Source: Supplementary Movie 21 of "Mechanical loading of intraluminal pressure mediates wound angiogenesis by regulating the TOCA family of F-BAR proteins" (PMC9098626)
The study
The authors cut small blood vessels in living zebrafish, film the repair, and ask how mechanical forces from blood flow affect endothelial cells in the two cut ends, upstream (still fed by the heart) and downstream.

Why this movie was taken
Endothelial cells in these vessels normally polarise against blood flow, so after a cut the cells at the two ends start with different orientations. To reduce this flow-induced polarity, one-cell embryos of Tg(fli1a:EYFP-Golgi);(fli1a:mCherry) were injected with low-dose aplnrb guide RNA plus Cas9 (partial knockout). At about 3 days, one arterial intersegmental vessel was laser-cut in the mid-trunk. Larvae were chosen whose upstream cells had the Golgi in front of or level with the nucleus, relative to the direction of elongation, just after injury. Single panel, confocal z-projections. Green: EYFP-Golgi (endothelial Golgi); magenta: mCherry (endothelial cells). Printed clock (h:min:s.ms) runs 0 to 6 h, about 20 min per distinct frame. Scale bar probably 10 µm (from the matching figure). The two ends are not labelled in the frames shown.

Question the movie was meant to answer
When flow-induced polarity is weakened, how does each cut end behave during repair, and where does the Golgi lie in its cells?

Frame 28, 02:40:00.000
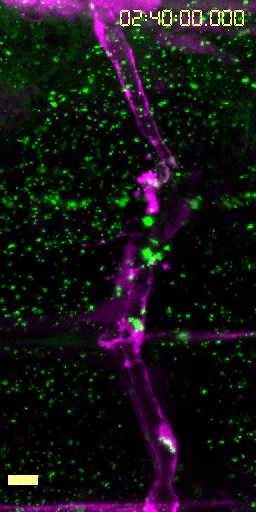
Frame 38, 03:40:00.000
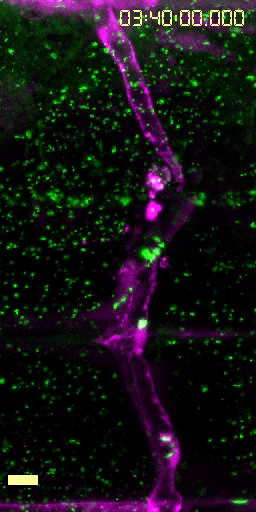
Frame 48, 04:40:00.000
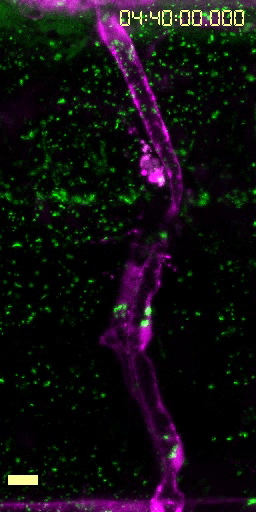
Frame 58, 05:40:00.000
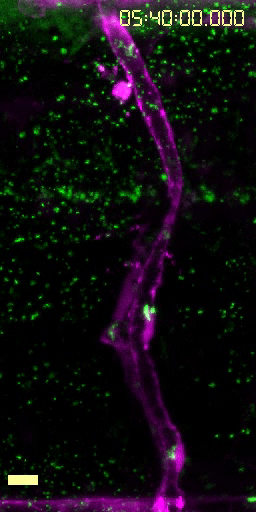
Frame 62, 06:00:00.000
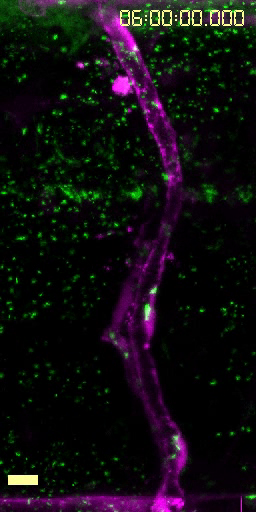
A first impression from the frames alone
The ring remnant loses EYFP but keeps mCherry after apparent uptake, a second possible case of phagosomal quenching. The ring carries both EYFP and mCherry and persists for more than 3 h beside the presumed macrophage. At 3:40 it is squeezed against that cell. At 4:00 a mottled, double-positive round compartment lies inside or over the cell. This compartment loses EYFP over about 4:20-5:00, and by 5:20 the cell is a compact, almost purely mCherry body. The summary proposes quenching from the round EYFP body alone. The ring is a separate target with a similar order of events, and it is easier to follow because it stays in view. Established: EYFP is more acid-sensitive than mCherry. Inference: the loss marks phagosome maturation over roughly an hour. It also raises the question of why a target touched by 0:40 was not taken up until about 4:00.

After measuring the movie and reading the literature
Glowing ring at laser cut fades without uptake
A glowing ring left at the laser cut loses green signal, but about a third of the loss comes before a neighbouring cell appears to take it up, and similar marks in three other filmed fish also dim without being carried off, so this movie does not show that a cell compartment acidified it.

What is missing comes first: no unlabelled cut fish, z-stack, macrophage marker or pH test is available, so what the ring is made of remains inferred. This is one ring in one fish.

After a laser cut to a zebrafish intersegmental artery, a ring stays in the gap. The first reader saw an endothelial remnant whose EYFP was quenched after uptake. The movement is real: an mCherry-bright cell touches the ring from about 0:40, a mottled compartment appears by 4:00, and it travels with the cell from 4:40. Uptake by a phagocyte is plausible.

The green loss does not mark that event. Green-to-red falls from 0.80 to 0.52 by 3:40, before apparent uptake, and green itself drops 35% while red stays near 90. The later drop to 0.25 coincides with a one-third loss of green puncta across the field and with red rising as the cell's mCherry mixes in. The final body is red-saturated and still has some green.

Other fish supply the control. A ring or arch lies at the cut in 4 of 4 other ablation movies opened, and in 3 of 3 that run for hours its green dims with no visible uptake. With a registered fixed mask, Movie 20's ring falls from 61 to 39 in the first hour, 30 by 3:40 and 16 at 6:20; Movies 25 and 27 lose 40% and 50% over the well-tracked part. Movie 7, with no red protein, shows a ring in its bead and far-red Qdot panel. Four of four fish with both panels lack the mark before injury and have it afterwards.

The favoured account is a fluorescent scar at the laser focus that fades and is here cleared by a cell. Several measurements go against making this firm. The marks differ in colour between lines. In Movie 27 both colours dim together. Movie 20's Golgi rod also loses a third of its saturated area, so ordinary bleaching contributes. Leaked beads might coat debris in Movie 7. No control shows a drop as abrupt as the one between 4:00 and 4:40, so a late acid component in this fish remains possible. A dying cell with real label is also possible, and would equally fade without uptake.

The paper pictures this ring in Supplementary Fig. 12e and similar marks elsewhere, without comment in the text searched. Acid quenching of engulfed cells is already a designed assay (PMC11024195), so nothing new is established. An unlabelled cut larva imaged in several channels would decide whether the ring is scar.

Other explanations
1) Dead endothelial-cell remnant with genuine label that bleaches, leaks or degrades, about 22%. For: Methods say ablation usually removes one EC; marks in Movies 25/27 are green-dominant, as labelled membrane could be. Against: even overlap of a Golgi and a cytosolic label; Movie 7 ring in channels with no endothelial label. Also predicts fading without uptake.
2) EYFP acid quenching as the main cause of the late fall, about 15%. For: the steepest drop (0.49 -> 0.25, 4:00-4:40) follows apparent uptake and exceeds any step in Movie 20. Against: earlier loss; field-wide green drop at the same step; R rises through mixing; EYFP identity unproven.
3) Projection overlap only, ring left behind, about 3%. Against: nothing remains at the old place after 4:40 and the compartment moves with the cell.

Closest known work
Nearest opened: PMC11024195 (passages): designed mCherry-eGFP tandem in apoptotic cells; eGFP quenches in acid phagosomes, bafilomycin/chloroquine prevent it. Same principle as the proposed reading; here the labels are unmatched, in vivo, with no blocker. Nothing new is left beyond an untested example.
PMC5493593 (opened, passages): zebrafish macrophages at vessel ruptures; cites laser-cut vessels repaired by macrophage traction. Same setting; no ring or quenching in passages read.
PMC2726581 (opened, passages): two-photon severing in zebrafish with debris and occasional epidermal death; no autofluorescent ring in passages read.
Not opened: PMC4553390 (microglia engulf UV-ablated neurons; abstract), PMC6028026 (macrophages at wound vessels; abstract), PMC7506017 (cardiac ablation autofluorescence; opening).

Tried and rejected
Late compact body for a ratio: red saturated. G/R after 5:20: too few pixels (18). Loss wholly a focus effect: most decline precedes 4:40 with stable puncta at 2:00-4:20 (17, 18). First Movie 20 ROI (22): its pixel choice let vessel and cell mCherry in, biasing G down; replaced by a fixed registered mask (40). The top-60 measure (27: 60 -> 27) is not monotonic, rising to 70 at 1:20, probably from a nearby green dot. First Movie 25/27 values (38): undrifted ROI; replaced (40). Movie 25 after frame 60, and Movie 27 frame 60 onward: tracking poor (c <= 0.66), discarded. 'Golgi rod stays bright': narrowed, its saturated area falls by a third. Common autofluorescence colour across fish: not shown.

